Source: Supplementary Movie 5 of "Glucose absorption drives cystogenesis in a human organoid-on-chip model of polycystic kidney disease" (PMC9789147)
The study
The authors grow kidney organoids from human pluripotent stem cells carrying polycystic kidney disease (PKD) mutations, place them in microfluidic chips, and test how flow, media volume and glucose relate to the behaviour of their cysts.

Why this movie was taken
It follows a fluorescent glucose analogue in an organoid under flow; a companion movie uses a diffusive static condition. The organoid is PKD2-/- (WTC11 iPS cell background), attached in a coated flow channel and perfused at 0.2 dynes/cm2 with medium containing 36.5 µM 2-NBD-glucose. Left panel: phase contrast. Right panel: the same field in the GFP channel (widefield), where green reports NBD-glucose, both in the medium and in the tissue. The paper distinguishes cysts from the non-cystic compartments of the organoid; neither is labelled in the frames. Frames are 5 min apart; the printed clock runs from 00:00 to 03:45 h. Scale bar 200 µm. The methods note that bubbles from the tubing sometimes disturbed cysts.

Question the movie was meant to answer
Where and when does NBD-glucose signal change in the organoid, its cysts and the surrounding medium under flow, and does the shape or size of any part change?

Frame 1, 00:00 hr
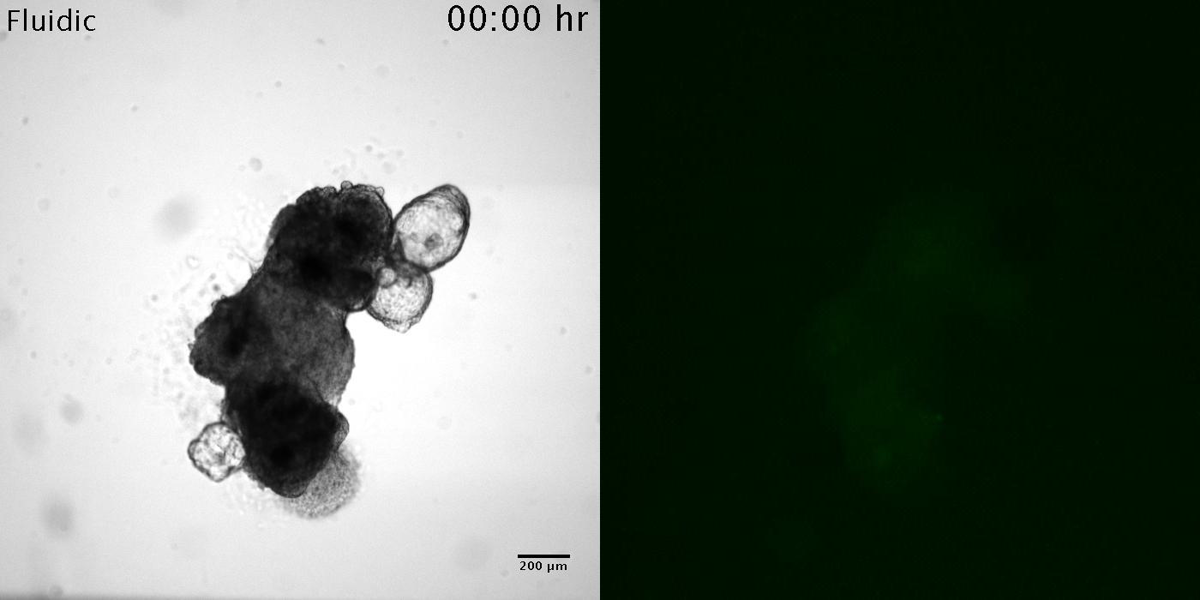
The organoid is a cluster of human kidney-like tissue lacking polycystin-2, a cation channel of cilia and ER whose loss makes tubules prone to balloon into cysts. Its dense, light-blocking lobes are probably the non-cystic compartments, where tubules, podocytes and stroma would be packed together. The translucent, thin-walled sacs at its edge, two adjoining ones beside one end and a smaller one near the other, look like cysts, each an epithelium around a fluid-filled lumen. A paler, grainy bulge at that second end could be another cyst out of focus, or spreading tissue.

In kidney, proximal tubule cells take glucose from the lumen through apical SGLTs and release it basally through GLUTs; water follows the absorbed solute. Which face these cyst cells turn to the medium is not visible, and it decides how a lumen could fill: apical side inward would require secretion, apical side outward would let absorption from the medium do it. Other work on PKD organoids under flow concluded that cyst growth is absorptive rather than secretory [PMC12292604]. NBD-glucose will test whether sugar enters the cells, crosses into the lumens, or stays outside, and whether cyst size follows.

At time zero the medium is almost dark, so little tracer has evidently arrived. The dense lobes glow only faintly, which could be autofluorescence or the earliest uptake, and the cysts do not stand out. This is effectively the baseline, with the cysts already inflated.

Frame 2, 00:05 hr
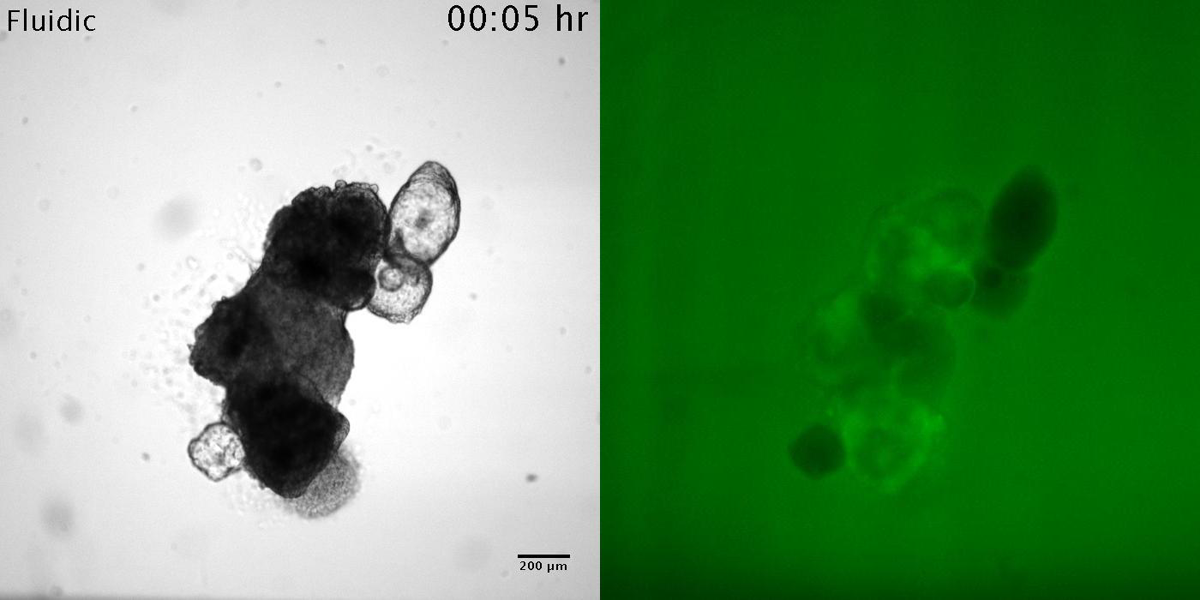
Perfusion has delivered NBD-glucose around the whole organoid within five minutes, and the cyst epithelia are holding it out. The medium beside the tissue glows, although one margin of the field is still dimmer, so the tracer has probably not finished filling the channel. The two paired cysts and the smaller one at the other end stand out as dark volumes. Their lumens therefore hold much less tracer than the medium, as expected if sealed walls make entry depend on slower transport through cells. Widefield light from medium above and below probably hides how empty they are.

The dense lobes already exceed the medium slightly in patches and rims, suggesting rapid uptake, probably through glucose transporters, though surface binding or tracer trapped between cells could contribute. The paler middle lobe is still darker than the medium. The grainy bulge casts no comparable shadow, which weakens my suggestion that it is a cyst.

The paired cysts have swung slightly, and the larger looks longer and narrower while the dense tissue stays put. Flow probably tilted or deformed these compliant sacs; volume gain is not established.

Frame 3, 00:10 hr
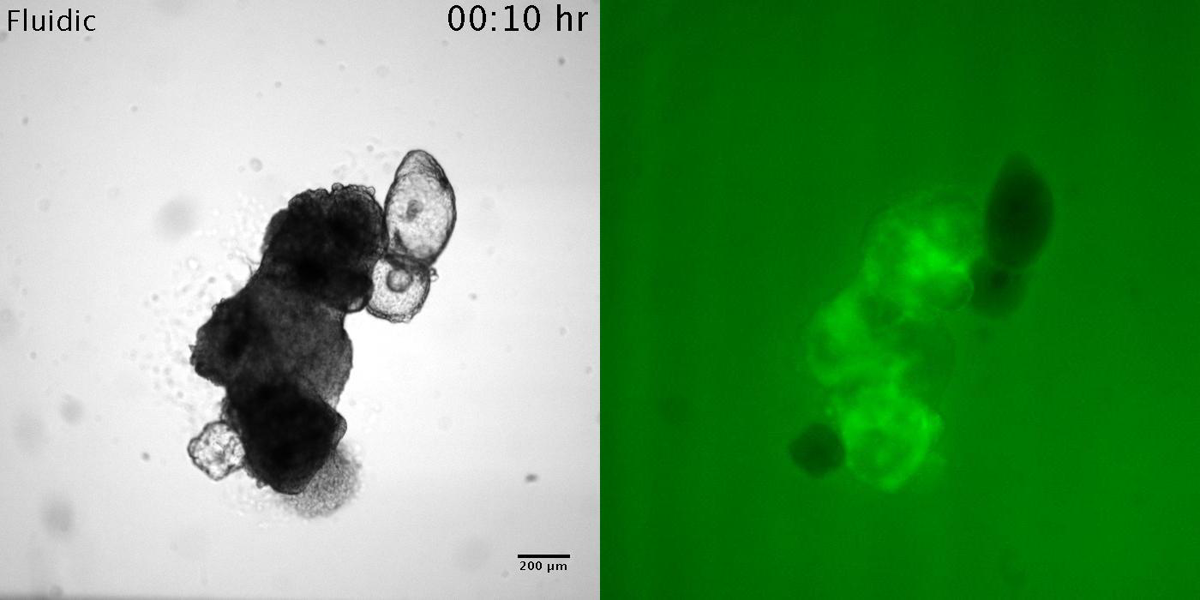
The dense, probably non-cystic lobes are now concentrating NBD-glucose: their glow climbs to about 1.4-1.5 times the medium within five minutes, while the medium beside them brightens only a little. A tissue merely equilibrating with the medium would not be expected to outshine it, so cells are probably importing the analogue. GLUTs or SGLTs could carry it: in human proximal tubule cells, SGLT2 inhibitors reduce its uptake [PMC6328422]. Phosphorylation by hexokinase may help retain it. Binding remains a serious alternative, since in T cells its labelling is insensitive to transporter inhibitors [PMC7116014].

Uptake is uneven. Bands and rims surround dimmer pockets, including a thin-rimmed round body beside the smaller paired cyst, which may be lumens or less active tissue. The paler middle lobe has risen from below the medium to just above it. Its smooth outline and weaker light blocking would suit a fluid-filled cavity, but thin tissue taking up tracer later would look the same.

All three cysts remain dark, so their epithelia still keep most tracer out of the lumens, and their thin walls show no bright rim. The larger cyst has swung further upright, again probably displaced by flow, without clear evidence of volume gain.

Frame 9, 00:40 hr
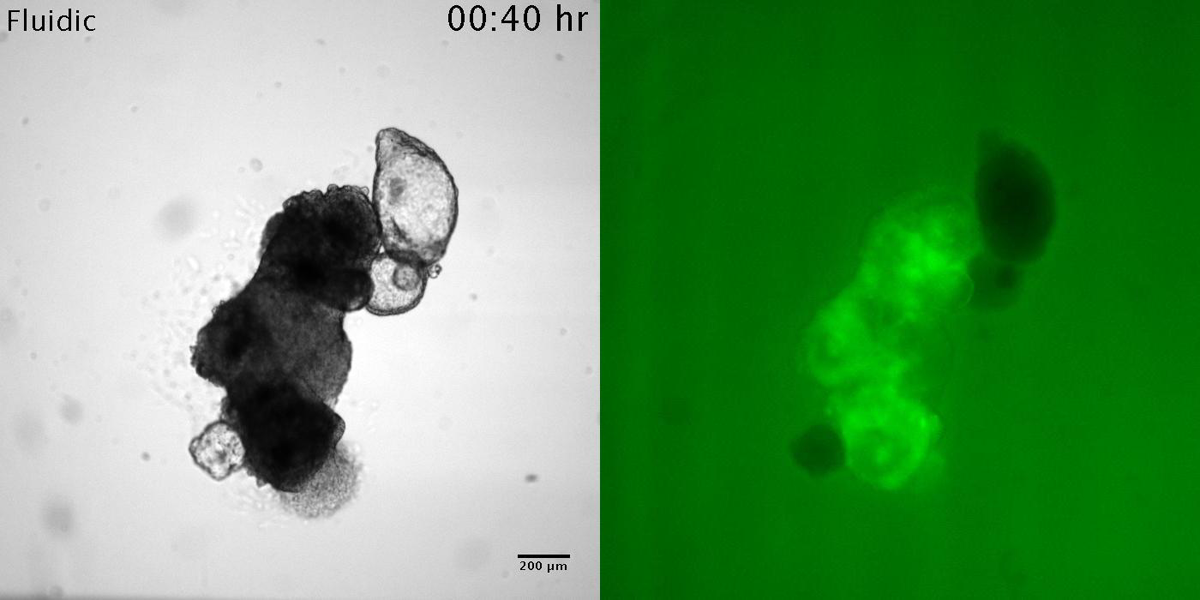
The larger paired cyst is now probably taking on fluid. Its outline lengthens from roughly 450 to 530 µm and widens from about 265 to 310 µm, steadily over the half hour, as its outer wall bows and its tip leans toward the dense lobe. Tilting alone could lengthen the profile, but growth in both dimensions, with a deepening shadow in the tracer, favours a fuller sac over a flattened one. I therefore now favour swelling as well as the displacement I emphasised before.

Solute transport into the lumen, with water following, could drive this, but the lumen stays dark, so NBD-glucose is not visibly accumulating there. Unlabelled glucose or salt could still be crossing. The neighbouring cyst does not enlarge, yet its shadow fades from about 0.65 to 0.75 of the medium. Tracer may be entering that lumen, although the cyst also shifts and is partly overlapped. The third cyst holds its size and lightens less, so neither swelling nor fading is uniform.

The dense lobes brighten further, by about a tenth, and the middle lobe climbs clearly above the medium, while the medium itself is level. This is consistent with continued cellular retention, though binding remains possible.

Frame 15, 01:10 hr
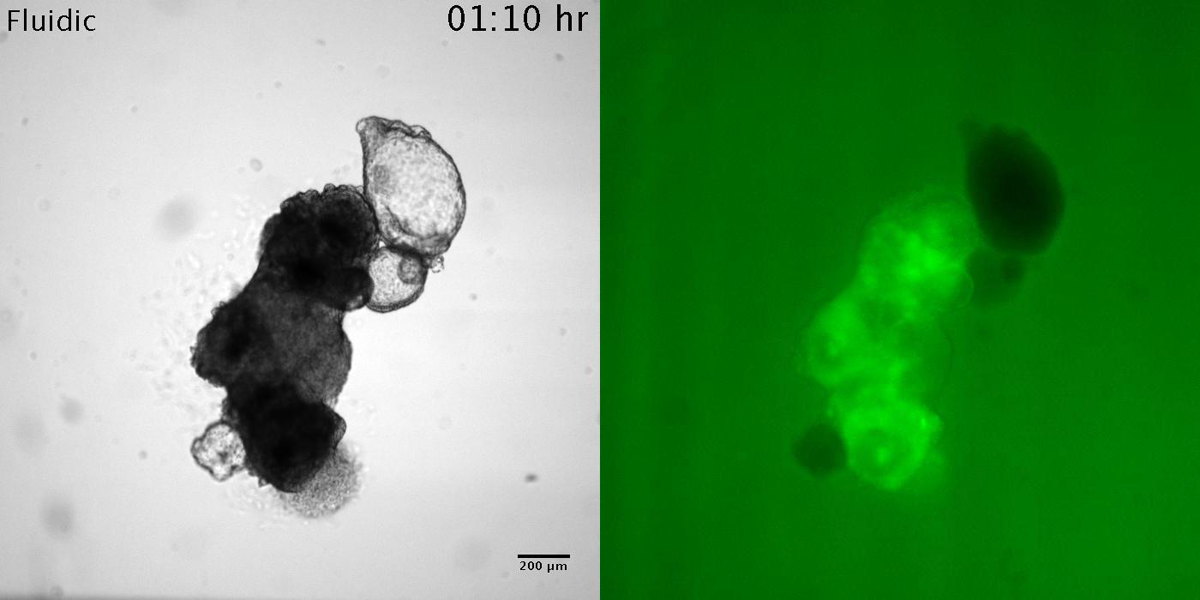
The larger paired cyst keeps expanding, most likely by gaining fluid. Its body now broadens more than it lengthens, from about 310 to 370 µm across but only about 535 to 570 µm along, gradually across the half hour. A sac growing rounder, with a tracer shadow that deepens and spreads with it, is hard to explain by tilting, which mostly alters apparent length. Its tip still leans toward the dense lobe, so changing orientation contributes to the profile. The upper wall near the tip becomes scalloped, which a uniformly taut balloon would not show; slack folds turning into view or small outpocketings of the epithelium are both possible.

The two smaller cysts behave differently. Their shadows fade slowly, to about 0.8 and 0.7 of the medium, without either enlarging, so NBD-glucose may be slowly entering their lumens, although a thinner fluid layer would also let more medium glow through. A small round compartment within the smaller paired cyst's outline stays darker, suggesting separate access. The third cyst's outline barely changes.

The dense lobes brighten more slowly than before, so net retention is probably slowing, while the paler middle lobe continues to gain on the medium.

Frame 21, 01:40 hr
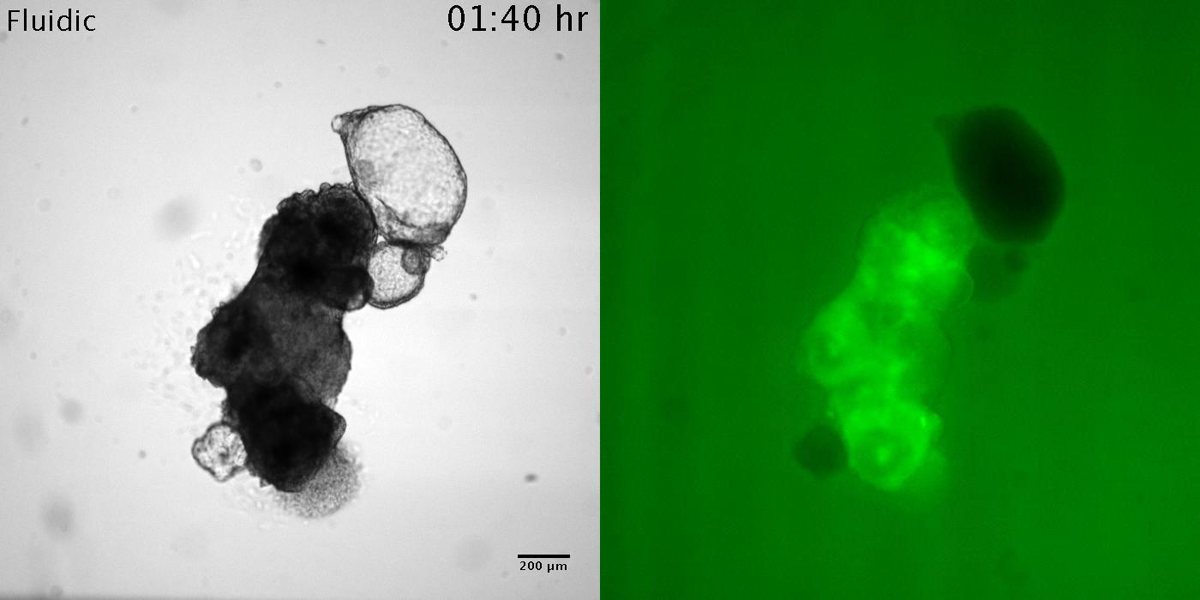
The larger paired cyst is still filling, and its epithelium appears to be using up slack to make room. The scallops along its upper wall are still present at 01:20 and gone by 01:25, when the cyst also lengthens in a small step; by 01:40 the wall is one smooth bowed contour. Over the half hour the outline gains roughly 30-40 µm in length and 30 µm in width. This favours slack folds pulled out under rising pressure over the outpocketings I considered earlier, although the cyst is still tilting over the dense lobe and some folds could have turned out of view. Unfolding would let the sac enlarge within minutes without new cells; division is probably too slow to supply that wall. The small beaded tip persists, perhaps a stiffer or separate compartment.

The lumen becomes darker still as the sac thickens, so incoming fluid is probably diluting whatever tracer crosses. The smaller cysts' shadows fade a little more without enlargement. The dense lobes still gain about 3% on a level medium, so NBD-glucose entry continues to exceed loss, though more slowly. The middle lobe gains more, reaching about 1.35 times the medium, so its cells or cavity are still loading.

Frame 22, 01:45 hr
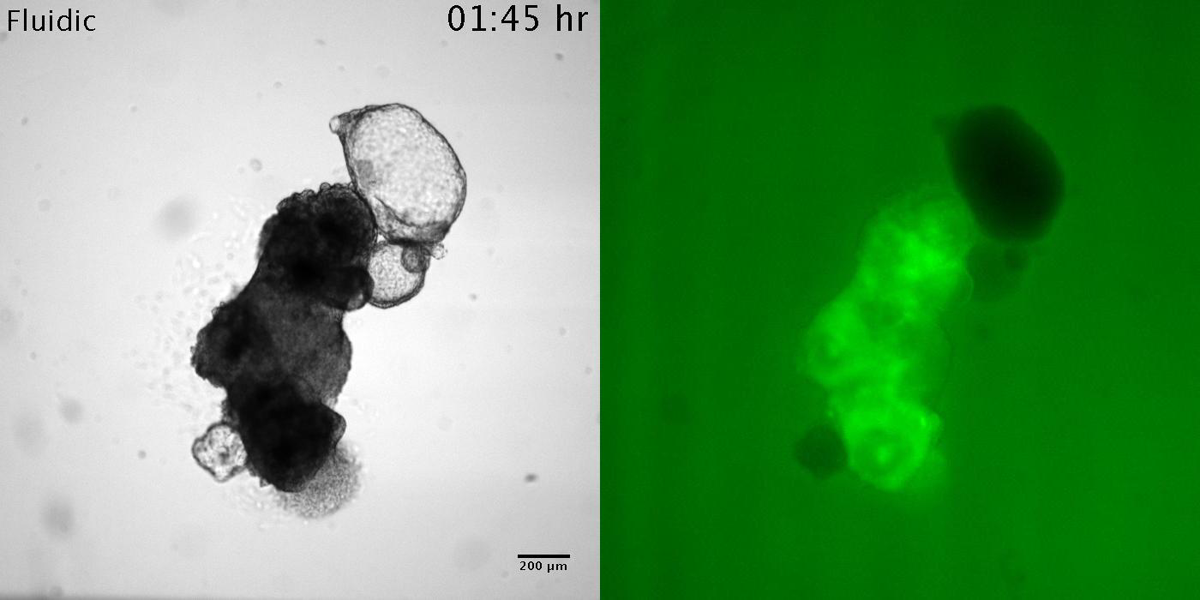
The organoid is essentially holding steady over these five minutes. The larger paired cyst keeps its smooth, bowed outline and shifts only slightly, with no measurable gain in length or width. The last half hour's broadening would predict less than 10 µm in this interval, so filling may have slowed or may simply be too small to resolve. The scallops do not return, so the epithelium is keeping the fluid that smoothed them. The curved line and double contour near the base remain, and could be a reserve fold not yet drawn out or just overlapping walls.

NBD-glucose stays partitioned as before: the large lumen remains the darkest, the two smaller cysts are intermediate, and the dense lobes remain brighter than the medium. Their gain in a single interval is under 1%, too small to show by itself whether uptake and loss have reached balance. The large cyst's epithelium still limits tracer entry.

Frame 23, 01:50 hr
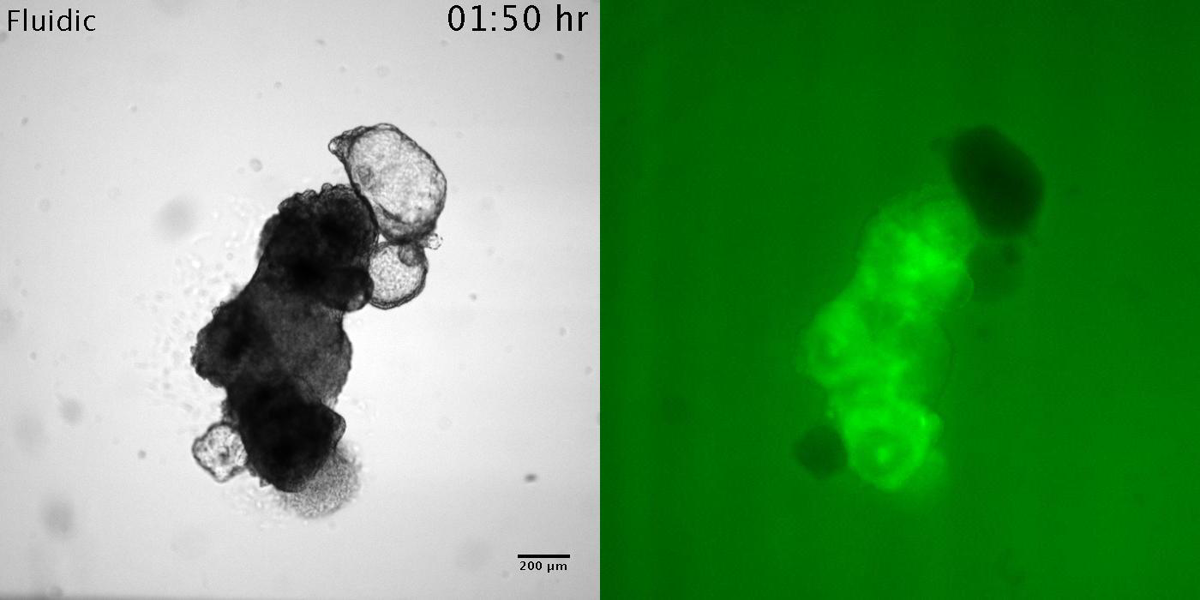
The larger paired cyst has abruptly deflated, losing within five minutes nearly all the fluid it gained since about 00:40. Its outline shrinks by about 15% in length and 20% in width, to roughly 510 by 320 µm, implying a volume loss near one half if depth shrank with width. Its bowed wall turns angular and crinkled, so the epithelium has gone slack, which supports true filling earlier.

Reabsorption across an intact epithelium is probably too slow for this. A brief leak through a tear or parted junctions, perhaps after overstretching, fits better, though no hole or jet is visible. A bubble or flow pulse could have triggered it, but the other tissue stays put. The smaller paired cyst barely changes, so it has not visibly received the fluid.

The tracer shadow contracts and clearly lightens, its core going from about a tenth to a third of the medium's glow, yet it is still dark. Thinner lumen fluid would explain most of this, and slight NBD-glucose entry could add to it; the breach evidently did not flush the lumen with medium. Dense-lobe signal shows no jump.

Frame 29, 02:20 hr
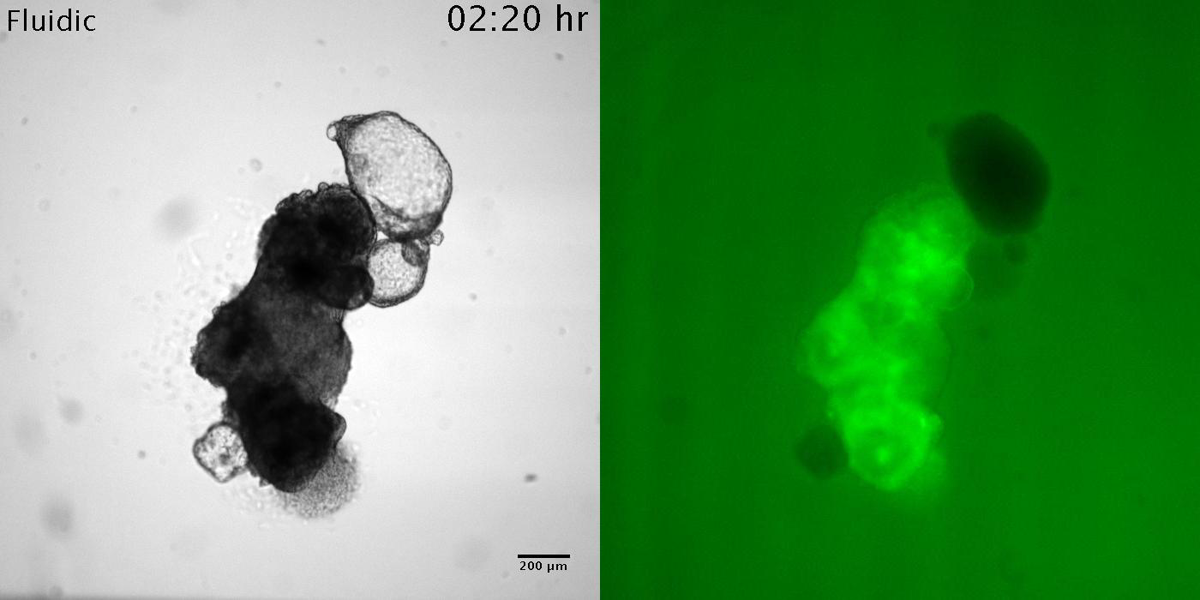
The larger paired cyst is refilling, so its epithelium has evidently sealed well enough to hold fluid again. Over the half hour its outline grows gradually by about 5% in length and 10% in width, and the angular, crinkled outer wall rounds into a smooth bow, still short of its size before the collapse. This would restore roughly a third of the volume lost, at a pace similar to the first filling. Slow filling, sudden loss and renewed filling fit a transient leak better than lasting rupture. Parted junctions closing once tension fell is a plausible mechanism, though none is visible.

The lumen's tracer shadow widens and darkens again. That favours thinner lumen fluid, rather than NBD-glucose entry, as the main reason it lightened on deflation. It also argues against bulk medium leaking back in; solute-driven water transport across the epithelium is more likely.

The smaller paired cyst keeps its size while its shadow fades slightly, its round inner compartment staying darker. The dense lobes keep gaining tracer slowly, by 2-3%, and the middle lobe slightly more, so collapse and refilling of the cyst do not visibly interrupt uptake elsewhere.

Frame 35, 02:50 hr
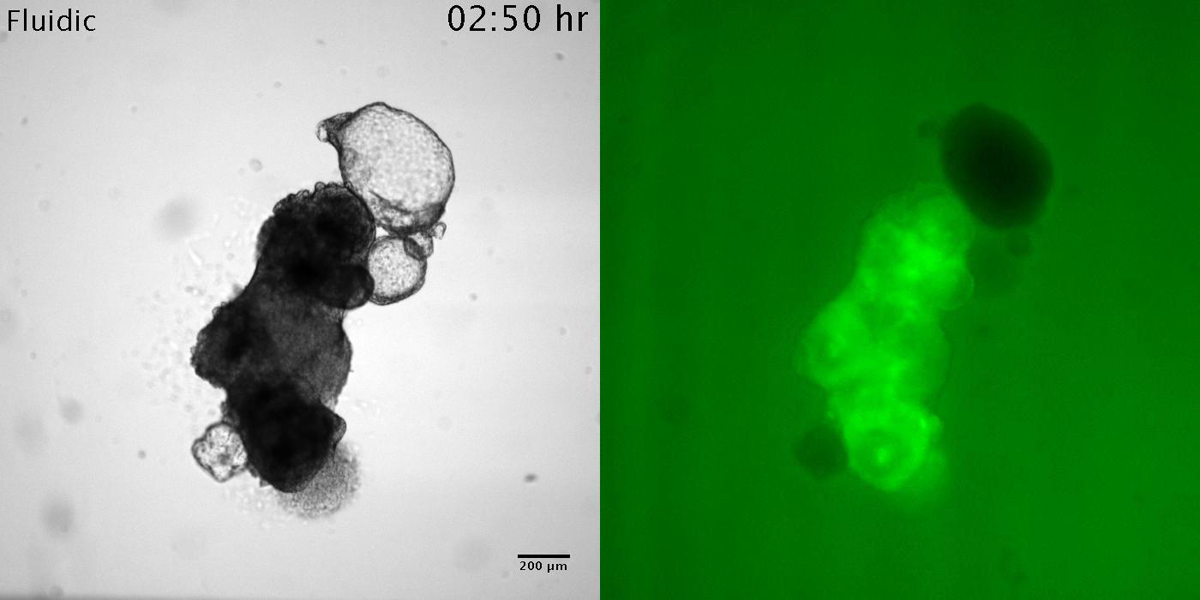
The larger paired cyst keeps refilling until about 02:45, then stalls. Its body grows more round than long: the tracer shadow widens by roughly 5-10% but lengthens little, and darkens to its deepest since the collapse. Between 02:45 and 02:50 this trend reverses slightly: the shadow lightens by a few percent of the medium's glow and shrinks a little. The change is small, but it breaks an hour of steady filling, so a minor leak or a balance between filling and loss is possible. Continued solute transport with water following would explain the filling, and NBD-glucose still does not visibly accumulate inside. The sac remains shorter than before the collapse, and a fold persists at its base while the outer wall smooths, so the epithelium probably still has slack.

As the cyst swells, it also rides up away from its neighbour. The small round compartment beneath it shifts to the smaller paired cyst's rim and now partly projects beyond it. This suggests a separate vesicle overlapping that cyst, rather than the internal compartment I described, which would explain its darker lumen.

The smaller paired cyst looks rounder without enlarging; the third cyst is unchanged. The dense and middle lobes still brighten slowly against the medium, so their uptake has not reached balance.

